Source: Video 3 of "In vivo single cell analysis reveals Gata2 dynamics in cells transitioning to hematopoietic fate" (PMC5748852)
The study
The authors use live confocal imaging of Gata2Venus reporter mouse embryos to follow expression of the transcription factor Gata2 in single aortic cells at the stage when blood cells arise from the endothelium (endothelial-to-hematopoietic transition).

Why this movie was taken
It is one of three example time-lapses of the reporter aorta with normal Gata2 function. A live 150 µm transverse slice of an embryonic day 10 embryo was kept in culture at 37°C. Green is Venus, a short-lived fluorescent protein made from the Gata2 locus (reports Gata2 expression; not a fusion protein). Red is anti-CD31 antibody injected into the aorta before slicing (marks endothelial cells and hematopoietic cluster cells). Single cropped view; frames every 15 min, printed clock 00:00 to 09:45 (h:min). The authors added an arrow to mark a cell in at least the last frame. No scale bar is visible; the exact matching figure panel is not stated.

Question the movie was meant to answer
What happens to the position, shape and Venus brightness of Venus-positive cells in the aortic wall over the recording?

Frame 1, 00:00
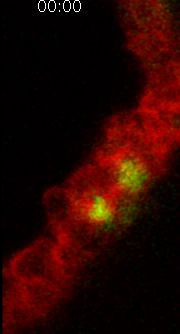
The slice holds a living stretch of embryonic aortic wall at the age when some endothelial cells turn into blood. From other work, these hemogenic cells lose their flat shape, round up and bulge into the lumen, joining clusters that include stem cell precursors, while transcription factors such as Gata2, Runx1 and Gfi1 shift them from a vascular to a blood programme. Gata2 is needed for this, and both its level and its timing matter. Because Venus is short-lived, its brightness can follow rises and falls in Gata2 expression with some delay, although it does not show where the Gata2 protein sits. The movie asks whether expression stays steady or varies as single cells change shape and position.

At the start, CD31 outlines a continuous wall, and only a few cells visibly express the reporter. Two neighbours clearly do: a smaller, brighter one and a broader, roughly round one, with a fainter patch beside them. Both lie within the wall, so neither has emerged. A rounded, CD31-outlined cell without obvious Venus bulges from the opposite face, which suggests that this side is the lumen. Rounding alone therefore does not predict high Gata2 expression here. Whether the two Venus-positive cells are already committed to blood cannot be told from one frame.

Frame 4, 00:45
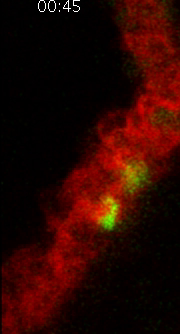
The two Venus-positive cells stay in the wall, but the brighter one changes shape: over the first half hour it goes from a compact body to a narrow, bent one, with its brightest part ending up on the side away from the presumed lumen. Live endothelial cells constantly remodel their actin cortex and junctions, so this is probably active reshaping, but it is not the bulging toward the lumen expected of emergence. It keeps expressing Gata2 strongly, while its rounder neighbour dims modestly and the faint patch beside them fades.

That dimming need not mean the gene is shutting off. The CD31 outline of the bulging cell fades over the same interval, as does that of a large rounded cell farther along the wall, while another small outline appears on the luminal face and a weakly Venus-positive cell comes into view deeper in the wall. Such scattered gains and losses suggest that the slice is shifting through the focal plane, so neither detachment of the bulging cell nor new Gata2 activation can be concluded.

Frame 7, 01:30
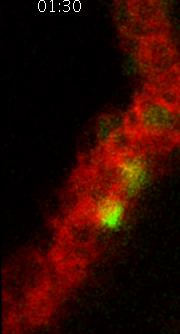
The brighter Gata2-expressing cell rounds up again without leaving the wall. Its narrow, bent body fills out over the first 15 to 30 minutes and is compact by 01:30, still on the side away from the presumed lumen. The earlier bending was therefore reversible, as expected if cortical actin and junctions are fluctuating (or the cell is tilting through focus), and was not a first step of emergence. Its Venus stays strong, and its rounder neighbour holds an intermediate level, so the neighbour's earlier dimming has not continued toward shut-off.

Weaker expressers are now clearer. The cell deeper in the wall keeps its faint Venus in every frame, now within a sharper CD31 outline, so it is a real low-level cell. On the luminal face, faint Venus appears from 01:15 inside the bulge that looked empty at 00:45. Gata2 could be switching on there, but the bulge's CD31 outline changes at the same time, so a different cell or level coming into focus is at least as likely.

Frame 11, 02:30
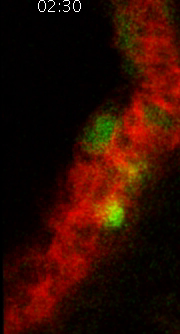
A cell on the luminal face now stands out as a Gata2 expresser. Venus in the bulge climbs at every step from 01:30, then spreads from a small patch to fill much of a broad, domed body still seated against the wall. Venus matures quickly, so an hour is long enough for new Gata2 transcription to produce this rise. The steady trend in one place makes activation more plausible than at 01:30, but the CD31 rim there is thin and faint, so a rounded cell moving into focus could look the same. The signal is uneven, with a brighter part next to the wall and a dimmer lobe beside it, so two overlapping cells remain possible.

The domed shape fits the emerging phase of the blood transition, though no detachment is seen. Meanwhile, the rounder cell in the wall resumes its earlier dimming, losing about a quarter of its Venus over the hour while still clearly visible, and the brightest cell stays in place, compact and only modestly dimmer. Gata2 reporter levels are therefore not changing in step across the wall.

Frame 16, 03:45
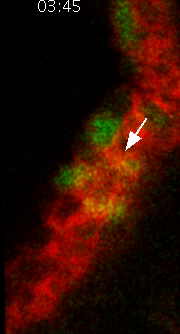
The strongest Gata2-expressing cell changes late and quickly. It stays compact and bright in the wall until 03:15, then within 30 minutes becomes a broader band extending toward the luminal side, overlapping CD31. Its peak nearly halves, yet the Venus summed over the whole band falls only by about a tenth, so the reporter is mostly redistributed rather than lost. Spreading of the cell fits this best, and no drop in Gata2 transcription is needed. A second Venus-positive cell coming into view as the first slips out of focus could look similar. Division is possible, but two daughters are not resolved, and the cell has not reached the lumen.

On the luminal face, a second Venus-positive cell appears between 02:30 and 02:45 and then persists. A single 15-minute step suggests arrival in the focal plane rather than new Gata2 transcription. The domed cell separates into two patches by 03:15, then the lower one fades and the upper brightens again, favouring two cells or strong reshaping over the steady activation suggested at 02:30. Farther along the wall, a faint expresser strengthens.

The rounder cell keeps dimming until about 03:30, then holds as a weak patch without disappearing. The authors' arrow now points near it.

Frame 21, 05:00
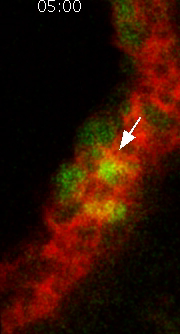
The arrowed cell now becomes the strongest Gata2 expresser in the wall. Venus appears by 04:15 on the luminal side of the weak patch left by the rounder cell, holds until 04:30, then climbs sharply into a compact, rounded body by 05:00. Renewed Gata2 transcription could produce this, since Venus matures quickly. The CD31 pattern along the wall stays in register, arguing against a shift of the whole slice, but this cell could still be moving into focus. The weak patch stays distinct beside it until at least 04:45, so whether this is the rounder cell recovering or a neighbour is unresolved. It remains embedded, with no bulging yet.

The domed luminal cell does the reverse. It swells until 04:30, then its centre loses more than a third of its Venus in one 15-minute step, just as the CD31 outline around it is redrawn. Signal and outline changing together point to reshaping, or to a different cell or level coming into view, rather than to reporter decay alone. The lower luminal cell broadens, rounds and brightens. The formerly brightest cell keeps its band shape, so its spreading was lasting, and it gains about a quarter in Venus from 04:00, so it is probably still expressing Gata2. Several cells therefore rise together while the domed one falls.

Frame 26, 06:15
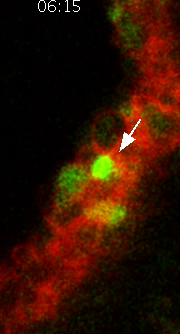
The arrowed cell pulls further ahead as the strongest Gata2 expresser while rounding into a compact body. It broadens briefly at 05:15, narrows at 05:30, then brightens most steeply between 05:45 and 06:00. Its bright area also grows in that step, so contraction concentrating existing Venus cannot account for the rise: total Venus at the cell goes up by at least half from 05:15 to 06:00, and its core then exceeds the display range. Sustained Gata2 transcription probably contributes, though a fuller section of the cell moving into focus could add brightness. By 06:15 its edge is sharp and it has moved only slightly toward the lumen, still seated within the CD31-positive wall. The diffuse Venus on its deeper side fades meanwhile, as if one cell were drawing in or a neighbour dimming. Rounding fits preparation for emergence, but also mitotic rounding or early cell death; neither division nor fragmentation is visible.

The domed luminal cell's Venus fades steadily toward background. A CD31 ring becomes clear at its site from 05:15 and persists, but the Venus extends beyond the ring and fades in parallel inside and outside it. A Venus-positive cell slipping out of the plane behind a Venus-low neighbour fits this at least as well as a fall in Gata2 expression within the ringed cell. A small expresser where the wall turns, beside the dome, brightens until 05:45. The lower luminal cell and the band-shaped cell rise only modestly, so the steep surge is local.

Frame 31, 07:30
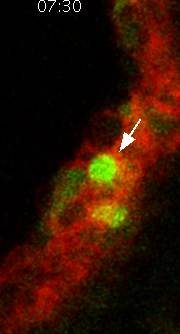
The arrowed cell remains the wall's strongest Gata2 expresser, but its rounding is not a one-way step. By 06:30 it loses its compact outline and becomes an irregular wedge tapering away from the lumen. It fills out again from 07:00 and is a broad, nearly circular body by 07:30. Its brightest core is smaller than at 06:15, but strong Venus covers a larger area. Sustained Gata2 expression with cortical reshaping is plausible, though a wider part of the cell may have entered focus. In the zebrafish aorta, contraction of emerging cells is also uneven, with closing speed oscillating over about 40 minutes (PMC6105311); whether this cell is doing the same cannot be told from 15-minute steps. The reversal and enlargement make early death or one continuous mitotic rounding less likely. The cell is still embedded, so it may be preparing to emerge but has not done so.

The diffuse Venus on its deeper side returns by 06:30 and persists, weakening my 06:15 suggestion that it was being drawn in; a neighbour is likelier. The lower luminal cell stretches along the wall and dims, while the band-shaped cell stays bright. The CD31-ringed cell stays, with Venus now no higher than the surrounding wall.

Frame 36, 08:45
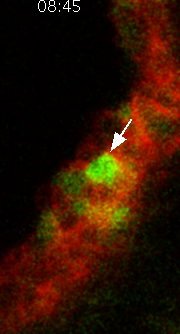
The arrowed cell keeps expressing Gata2 strongly while reshaping again. It stays round until about 08:00, then from 08:15 the shoulder facing its luminal neighbour broadens, and by 08:45 it is an angular oval leaning toward that Venus-positive neighbour. Its Venus becomes patchier and slightly dimmer only at the end, as its bright area widens, so spreading of existing reporter could explain this without a drop in transcription. Cortical remodelling at its contacts is the likely cause. It still sits in the CD31-positive wall, so leaning lumenward is not yet emergence.

The stretched luminal cell resolves by 08:00 into two Venus-positive bodies, a rounded one beside the arrowed cell and a smaller one farther along the wall. No mitotic rounding preceded this, so two overlapping cells are likelier than division. The band-shaped cell, which had regained about half of its 04:00 level again by 08:00, loses only about a tenth by 08:45. Its bright core shrinks toward the deeper side, but Venus still spans the band, so it has not switched off. A small Venus patch beside it at 08:45 is too new to interpret.

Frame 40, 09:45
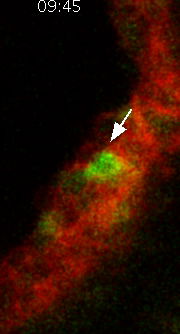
The arrowed cell looks dimmer while still seated in the wall, but this is not clear evidence that Gata2 expression is falling. Its Venus drops by about a fifth between 08:45 and 09:15, then changes little. Stroma and stretches of wall without obvious Venus-positive cells lose about a quarter of their signal in this channel over the same half hour, while CD31 barely changes. A shared drop in Venus excitation or detection is therefore the simplest cause. The cell's shape does change: the round-to-oval body becomes a low wedge by 09:45, with one corner extending toward its luminal neighbour.

The band-shaped cell loses more than the shared drop. A third of its Venus goes in the single step to 09:00, and nearly half by 09:15, leaving a faint remnant. Gata2 may be switching off there, but so fast a loss suggests that movement out of focus also contributes. The small patch beside it is almost gone by 09:30. The rounded luminal cell also dims beyond the shared drop, while the one farther along the wall dips, rounds and partly recovers.

The movie thus shows one marked rise and a long high phase in the arrowed cell. That fits part of a pulse of Gata2 expression, but the fall that would complete it is not established, and the cell never emerges.

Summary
Some endothelial cells in the embryonic aorta become blood cells, a change that from other work requires tightly dosed Gata2. In this wall, Gata2 reporter levels varied cell by cell. At 00:00 two embedded cells clearly expressed it. The rounder one dimmed to a weak patch by about 03:15. The brighter one bent and recovered by 01:30, stayed strong until 03:15, and by 03:45 had spread into a band with little loss of total Venus. The band then gained about half again by 08:00 and fell steeply after 08:45. On the luminal face, a domed cell gained Venus from 01:30, was bright until 04:30, then faded toward background by 06:30 as a Venus-low, CD31-ringed profile became clear at its site. The arrowed cell appeared beside the rounder cell's remnant by 04:15, brightened steeply to 06:00, and stayed strong while changing between compact, wedge-shaped and round. Its dimming from 09:00 matches a drop in the Venus channel across the whole tissue, so it need not be a fall in expression. Short-lived Venus makes real rises and falls in Gata2 transcription plausible, but movement through focus probably contributes. No Venus-positive cell was seen to detach, and no division was resolved. In the companion movies of the same reporter, a marked cell does come to stand as a sphere on the luminal side, so emergence can be seen in such cultures.

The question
The movie answers this partly. Position is the clearest part: the Venus-positive cells stay in or against the wall, and the arrowed cell moves only slightly lumenward between 05:00 and 09:45. Shape changes repeatedly and reversibly, as in the lower cell (00:00 to 01:30) and the arrowed cell (compact at 06:15, wedge-shaped at 06:30, round at 07:30, wedge again at 09:45). Brightness changes differently among neighbours. The arrowed cell shows one strong rise (04:30 to 06:00) that contraction cannot explain, because its bright area grows too, and then a high phase whose true peak exceeds the display range. The band-shaped cell rises from 04:00 to 08:00 and falls from 08:45 by more than the shared drop. The authors' group describes rapid, pulsatile changes of this reporter in single transitioning cells (PMC8505554). This movie fits parts of that picture, but it does not show a completed pulse in the arrowed cell or repeated pulses. The arrowed cell's earlier identity is unresolved and focus effects remain.

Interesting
First, the arrowed cell rounds and then loses that shape without leaving the wall. Cells may test emergence reversibly, with rounding separable from commitment. In the zebrafish aorta, emergence alternates contraction with stabilisation, and closing speed oscillates over about 40 minutes (PMC6105311). I am fairly sure of the shape change but unsure of its meaning. Three-dimensional membrane and myosin imaging, followed by fate tracking, would test this.

Second, the domed luminal site loses Venus while a CD31-ringed profile persists (05:15 to 06:30). Because Venus outside the ring fades in parallel, a Venus-positive cell leaving the plane behind a Venus-low neighbour is at least as likely as Gata2 falling in a bulging cell. Confidence is low. Sparse permanent labelling with full z-stacks, plus Gata2 nascent-RNA staining, would separate these.

Third, neighbours change out of step, with the arrowed cell surging while the domed cell dims. This could reflect cell-intrinsic transcriptional bursts or local signalling such as Notch. I am moderately sure the brightness changes differ, but the mechanism is a guess. The late, tissue-wide drop shows why a constitutive second fluorophore is needed to control for focus and detection; acute Notch inhibition would test for coupling.

